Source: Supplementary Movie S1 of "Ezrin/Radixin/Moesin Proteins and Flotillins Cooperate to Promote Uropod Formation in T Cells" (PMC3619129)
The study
ERM proteins link the cell membrane to the actin cytoskeleton. The authors express normal, constitutively active or dominant-negative ezrin in T cells freshly isolated from human blood, and test what this does to cell shape, protein location and migration.

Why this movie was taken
It is part of the 2D migration assay. T cells were transfected with T567D ezrin-EGFP, a mutant that mimics the phosphorylated, active form. Four hours later they were placed on a layer of human brain endothelial cells (hCMEC/D3) pre-stimulated with IL-1β. No chemokine was added. Green is the tagged ezrin, so only transfected cells are green; the grey transmitted-light image also shows cells without green signal. Single panel, 20× objective, 37°C, four images per min for about 10 min; 1 s of movie is 2 min real time. Scale bar 20 µm.

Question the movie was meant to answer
How do T cells carrying active ezrin behave on an endothelial layer without added chemokine, and where in the cell is the ezrin?

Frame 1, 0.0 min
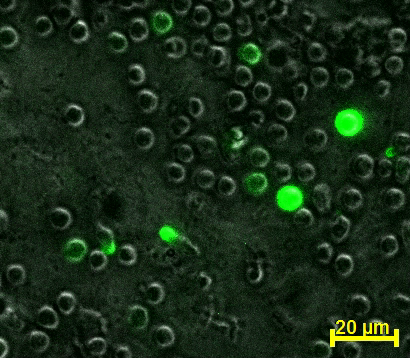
Human T cells are resting on a layer of brain endothelium, which appears only as faint texture beneath them. IL-1β is known to raise endothelial ICAM-1 and VCAM-1, the ligands for T-cell integrins, and can also induce endothelial chemokines, so "no added chemokine" need not mean no signal. Ezrin normally switches between a folded, inactive form and an open form that ties membrane proteins such as CD44 and PSGL-1 to cortical actin. In other work, chemokine briefly dephosphorylates ERM proteins, which loosens this cortex; the cell then polarizes, and active ERM gathers in the rear uropod. T567D mimics the phosphorylated state, so the movie tests whether persistently active ezrin stiffens cells into spheres or instead supports polarity and crawling.

At the start, most T cells are round and unpolarized, with or without ezrin-EGFP. Several dim expressers carry ezrin around their edge, consistent with cortical binding, while two very bright round cells are too saturated to show where it lies. At least two expressers are already asymmetric: one elongated cell concentrates ezrin at one end, and another has an ezrin-rich body beside a thin, weakly labelled extension. These ezrin-rich ends are probably uropods, but only the direction of movement can identify front and rear.

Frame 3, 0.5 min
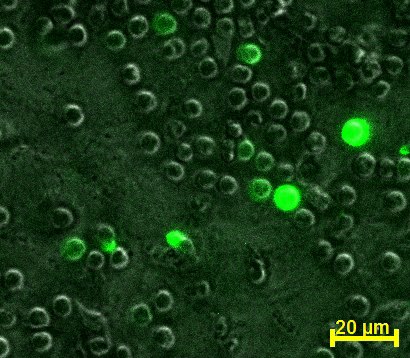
Two polarized expressers now support a rear position for active ezrin. At the edge of the field, a compact ezrin patch travels about 4-5 µm in 30 s, trailing a weakly labelled body that leaves view ahead of it. The cell with the thin extension draws that extension into a rounder body while its ezrin-rich pole advances about 2-3 µm toward it. This fits a uropod being pulled forward, probably by actomyosin contraction, but the front gains no ground, so it could be shortening rather than net crawling. The elongated expresser also rounds up, yet its ezrin cap shifts less than 1 µm: clustering does not require ongoing locomotion.

The very bright cells remain spherical. One shifts about 4 µm without acquiring a front or rear, so it is probably drifting or rolling, as many round neighbours, labelled and unlabelled, may be. A flat, tapered unlabelled cell also appears, partly overlapped by a round neighbour, so an elongated shape here does not depend on the mutant.

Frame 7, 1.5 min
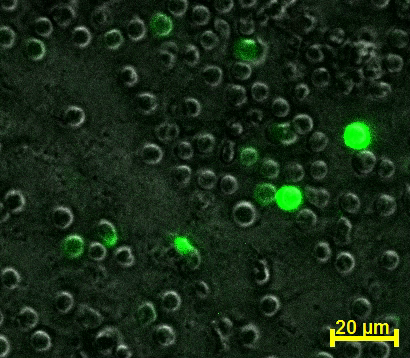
The expresser with the ezrin-rich pole now makes net progress. Its weakly labelled front extends about 4-5 µm in a minute, and the ezrin cap follows by about 3 µm in the same direction, while most round neighbours stay nearly in place. With front and rear both advancing, this is crawling rather than the shortening left open earlier, and the cap is a true rear, probably a uropod. Actin-driven protrusion at the front and contraction behind would explain it. Active-mimicking ezrin therefore need not block polarity.

The ezrin patch at the field edge has left view along its earlier path. The other capped cell edges about 2 µm toward its ezrin-poor end. That would be slow crawling with the cap behind, but an unlabelled round cell close to its rear shifts just as far, so passive movement is not excluded. Its compact cap looks broader, more like a crescent along one side, but only in the latest frame.

Both very bright cells remain spherical. Several cells come into focus and round up on the layer, including an expresser with ezrin around its edge. They are probably still settling from suspension, so some round cells may simply not have had time to adhere and polarize.

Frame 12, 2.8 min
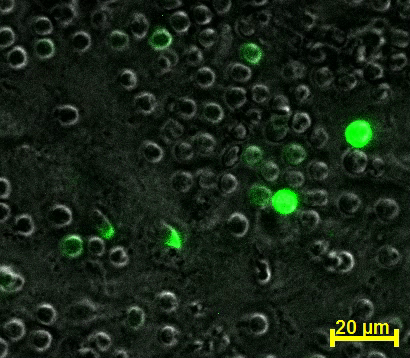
The crawling expresser reverses its polarity while its ezrin stays almost still. A faint new protrusion opens on the former rear side by about 1.8 min, when the old front is still extended; by 2.0 min the old front has collapsed into the ezrin-rich region. Between 1.5 and 2.2 min the centre of the ezrin mass moves less than 1 µm. The cap therefore becomes the rear of the new direction mainly because the weakly labelled body switches sides, not because ezrin travels across the cell. It then follows the new front by roughly 3 µm, ending as a compact wedge behind a thin, dark body. Because the ezrin-poor side again leads, the cap marks the functional rear. Contraction at the old front plus new actin protrusion opposite probably drives the switch. Without an imposed chemokine gradient, such a turn is plausible, but one cell cannot show why it happened.

The other capped cell becomes a thin, elongated body, probably by flattening onto the endothelium. Its cap stays at one end and edges about 2.5 µm more toward the ezrin-poor end, about 5 µm since the start; a round neighbour shifts the same way, so this may be partly passive.

Both very bright expressers stay spherical, as do most labelled and unlabelled cells.

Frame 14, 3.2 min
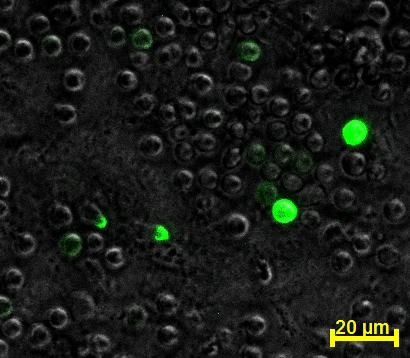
Both polarized expressers now crawl with ezrin behind them. The cell that reversed keeps its new direction: its ezrin wedge advances about 1 µm in the first 15 s, then some 3 µm to the next frame, ending as a compact cap behind a faint, flat body. Many cells across the field shift unusually far in that same step, so a pause in recording or a disturbance of the medium is more likely than a sudden jump by this cell. Its net advance still fits adhesions releasing at the back while myosin II contracts the uropod, though neither is labelled here.

The other capped cell, which had only edged along, moves farther. Its thin body broadens at the ezrin-poor end, and the cap follows by 3-4 µm, though the true interval may exceed 30 s. A nearby round expresser shifts under 1 µm, so bulk drift is unlikely. The cap was therefore in place before clear locomotion, and it now marks the rear in a second cell. Ezrin there could help hold the uropod together, but its position alone cannot show that it is needed.

Both very bright expressers stay spherical. One rounded expresser elsewhere shifts more than 5 µm in the same unusual step without polarizing, so distance alone does not identify crawling.

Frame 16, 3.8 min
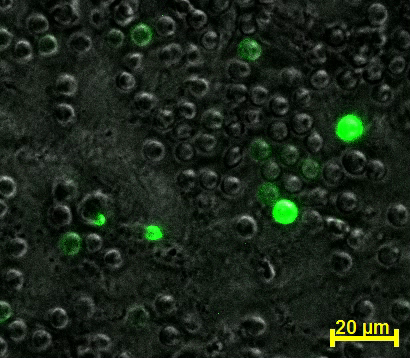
The ezrin-capped cells now fall out of step: one keeps crawling while the other slows at its rear. In the crawler with the faint, flat body, the ezrin cap follows that body another 2-2.5 µm in 30 s, in two similar steps, and stays compact. Its polarity has therefore persisted since the reversal, as expected if rear contraction keeps pace with protrusion.

The second cell's cap gains only about 1 µm, most of it in the first 15 s. Within the last 15 s its narrow body becomes a broad, rimmed outline about 9 µm across, wider than the round T cells nearby, with ezrin still confined to one edge. Actin-driven spreading without rear release would fit, but an unlabelled cell settling over it could look similar. Either way, its cap stays compact.

An apparently unlabelled cell rounds up, then elongates again within 30 s, so rapid shape change does not require the mutant. Both very bright cells remain spherical. One moves about 2 µm opposite to several dim round expressers nearby, arguing against uniform drift but not showing crawling.

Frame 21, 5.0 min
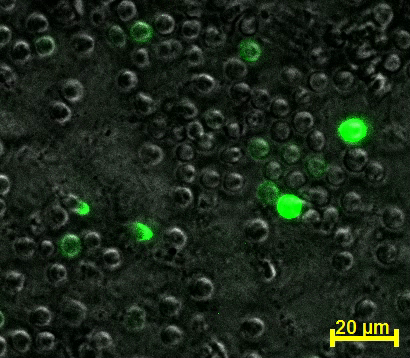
The two ezrin-capped cells trade pace, and both keep the cap behind. The cell whose rear had stalled now releases it: its cap advances about 1-1.5 µm every 15 s, roughly 6 µm in all, behind a narrow, weakly labelled body. Such even progress suggests that adhesion turnover and rear contraction are coupled to protrusion. The broad outline around this cell was gone within 15 s, so a passing cell now seems likelier than the front spreading I proposed. The other crawler slows to about 3 µm over the interval. In the latest frame its ezrin reaches farther forward along the body, perhaps as the uropod relaxes or changes shape.

Very high expression does not fix cells as spheres. One very bright expresser becomes oval from about 4.2 min and stays so, indicating a deformable cortex, without clear crawling. The other gains a blunt corner facing neighbours only at the end, which could be early protrusion or contact. Most dim expressers and unlabelled cells remain round.

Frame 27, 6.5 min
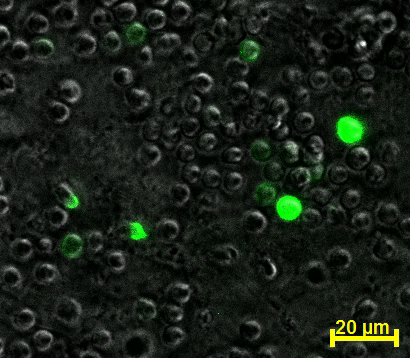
Persistently active ezrin stays at the rear while both polarized cells keep crawling, now more slowly. In the faster cell, the cap advances steadily by about 4 µm in 1.5 min behind an elongated, weakly labelled body. From about 6.2 min some ezrin also lines one flank, perhaps as cortex along the side feeds into the uropod. The other crawler's rear barely moves for the first 30-45 s, then gains about 2 µm. Its ezrin draws back into a compact mass with a short trailing point, so the forward spread at 5.0 min did not last; a lingering rear adhesion would fit the point.

The blunt corner on one very bright expresser was gone within 15 s, so it was not a developing front. The oval one rounds up again by about 6.0 min: its cortex deforms and recovers without polarizing.

From 6.0 min unlabelled cells sweep in over the dim expressers, too fast for crawling and probably floating. The altered outlines there are therefore likely overlap rather than ezrin redistribution.

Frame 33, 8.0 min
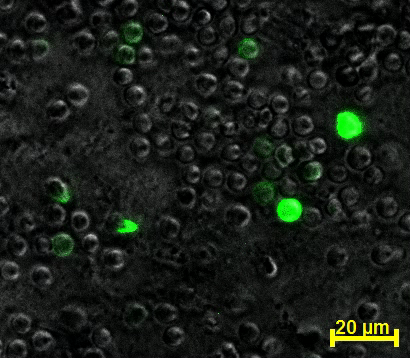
Both polarized cells keep crawling with active-mimicking ezrin behind them, but the uropods change shape as they move. In the cell with the trailing point, the tip is drawn in by about 7.0 min. Its ezrin then stretches into a narrow wedge by 7.8 min, still behind a weakly labelled body, as the mass advances roughly 3.5 µm overall. Front traction against a lingering rear adhesion would produce this stretch and recoil. The other cell's rear gains about 3 µm; its ezrin is compact at 7.0 min, then extends along the flank again, so the cap appears able to remodel despite the mutation.

A nearby round expresser also shifts almost 3 µm, so persistent polarity identifies crawling better than distance does. Another ezrin-rimmed cell arrives by 7.0 min and stays round, probably having just settled. One very bright expresser becomes slightly angular late on without clear protrusion; the other stays spherical. In the crowded cluster, an expresser's rim brightens where an unlabelled cell overlaps it, so ezrin redistribution there is uncertain.

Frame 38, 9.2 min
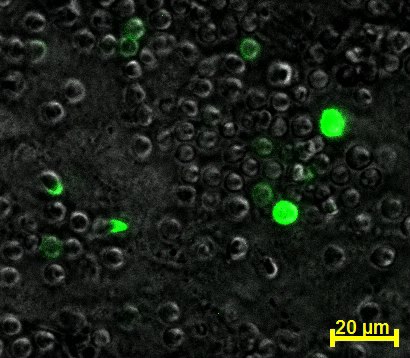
The two polarized T cells sustain crawling, and active-mimicking ezrin is concentrated at the rear of both. In the cell whose ezrin had spread along one flank, the signal becomes a brighter, compact crescent by about 8.8 min and stays so, while the cell's rear advances roughly 3.5 µm. Cortical flow could sweep membrane-linked ezrin back into the uropod, although a change in focus may add to the brightness. In the other cell, the pointed rear advances about 3 µm behind a weakly labelled body; its persistent wedge suggests continuing tension between front traction and rear attachment.

One very bright expresser travels about 5 µm, mostly after 8.5 min, while neighbours stay nearly fixed. It becomes oval but moves across its long axis without a visible front or uropod, so rolling or loose attachment is likelier than polarized crawling. The other stays spherical. In the crowded cluster, the brightened rim noted earlier is gone by 8.2 min, replaced by irregular ezrin patches beneath shifting unlabelled cells; overlap still prevents distinguishing redistribution from distortion.

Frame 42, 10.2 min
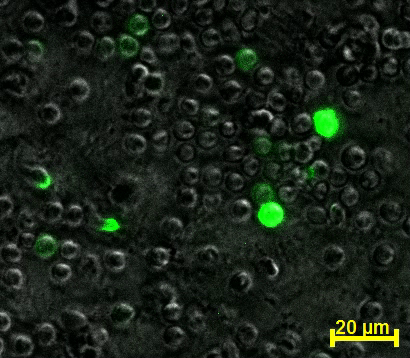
Both polarized T cells are still crawling with active-mimicking ezrin at the rear. In the faster one, the ezrin crescent advances about 4 µm behind its body, at a fairly even 1 µm or so every 15 s, so rear release is keeping pace with the front. In the other, the wedge briefly becomes a V open toward the front, as if ezrin lined both sides of the tapered tail, then draws into a more compact cap after gaining about 2.3 µm. This fits membrane-linked cortex being pulled in as the rear contracts and its adhesions release.

In the crowded cluster, the ezrin of one dim expresser condenses from a diffuse patch into a spot about 3 µm across, more than twice as bright at its peak, from about 9.5 min. Overlap alone explains this less well than the earlier changes, so ezrin may be clustering at one pole, but the cell gains little ground.

The spherical very bright expresser travels about 4 µm without a front or uropod, past a dim expresser that stays fixed, so it is probably rolling or loosely held. The oval one shifts about 2 µm and gains a corner only at the end.

Persistently active ezrin is thus compatible with polarity and crawling without added chemokine, but most expressers stay round. With so few crawlers and no matched control, the movie cannot show that the mutant promotes migration.

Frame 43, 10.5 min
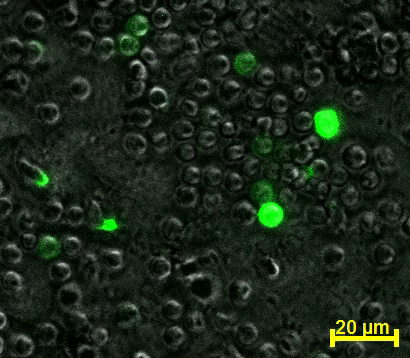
In the final 15 s, the two polarized T cells keep active-mimicking ezrin at the rear, and their backs advance at about their recent pace. In the faster cell, the ezrin cap gains about 1 µm, while the weakly labelled body narrows and reaches roughly 2 µm farther ahead. Protrusion slightly ahead of rear release would explain this stretch, although part of the front may simply have come into focus. The other cell's ezrin advances about 0.5 µm, and its forward prongs reduce to a compact mass with one short point, probably as cortex along the tail is drawn in.

The ezrin spot in the crowded cluster stays compact and brightens further, so the clustering has now lasted about a minute; this cell still shows no clear front and does not travel.

The corner on one very bright expresser is gone, so it was not a lasting protrusion; the other stays spherical and in place. A round, dimmer expresser shifts about 1 µm without polarizing. Large, dark-centred unlabelled cells appear within one frame, too abruptly for crawling, so they are probably floating above the layer.

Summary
T cells crawl by pushing an actin-rich front forward and pulling a contractile uropod behind. Ezrin can tie the uropod membrane to cortical actin. In this movie most T cells, labelled or not, stay round on the endothelium, but two T567D ezrin-EGFP expressers polarize and crawl throughout; a third leaves the field edge within the first minute with its ezrin patch apparently trailing. The first crawler has an ezrin-capped end from 0.0 min and edges only about 5 µm by 2.8 min, perhaps partly passively. Its cap then advances about 25 µm by 10.5 min, slowing near 3.8 min. The second crawls by 1.5 min, reverses near 2.0 min with ezrin at the new rear, then moves about 20 µm after 2.8 min. They average roughly 3.3 and 2.6 µm/min from then on, as upper estimates: the large step near 3.2 min is shared by many cells and probably reflects a recording pause or disturbance. Their caps stretch along a flank or into a wedge and compact again (5.0-10.5 min), probably as rear adhesions hold and release. Actin, myosin and adhesions were not labelled. Two very bright expressers shift and deform without a lasting front or uropod.

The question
The movie answers this partly. Ezrin's position is clear in the crawlers: it is concentrated at the functional rear, shown at 2.8, 5.0, 8.0 and 10.5 min, with direction established by the frames between. Many dim, round expressers instead carry it around the edge, and in the two brightest cells saturation hides its distribution. T cells with active-mimicking ezrin can therefore polarize and crawl without added chemokine, though most expressers do not. The movie cannot say whether the mutant promotes, permits or reduces migration: crawlers are few, settling continues, and there is no wild-type or EGFP-only control. In mice, T cells expressing the similar T567E mutant have raised membrane tension and migrate poorly (PMC7073024). Stimulated endothelium may also supply chemokines.

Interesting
When one cell reverses (1.5-2.2 min), its ezrin moves less than 1 µm while the weakly labelled front collapses on one side and a new one opens on the other. The cap becomes the new rear largely without travelling. An ezrin-rich, contractile region could stay anchored while protrusion switches sides, or ezrin could be exchanged locally. I am fairly sure of the observation in this one cell, not of the mechanism. Photobleaching recovery and myosin II inhibition during reversals would test it.

Both crawlers end up heading roughly the same way. A local endothelial cue or medium flow could explain this, or chance. Confidence is low: a round expresser nearby also shifts about 8 µm that way, although cells across the field drift only some 2-3 µm on average. Many tracks with controlled flow and blocked chemokine receptors would help.

The two brightest expressers look larger than most T cells and never polarize persistently. Excess active ezrin might stiffen the cortex or disturb adhesion, but activation state, poor health or glow from saturation could contribute. Confidence is low with two cells. Unsaturated imaging, viability staining and expression-matched wild-type ezrin would test a dose effect.

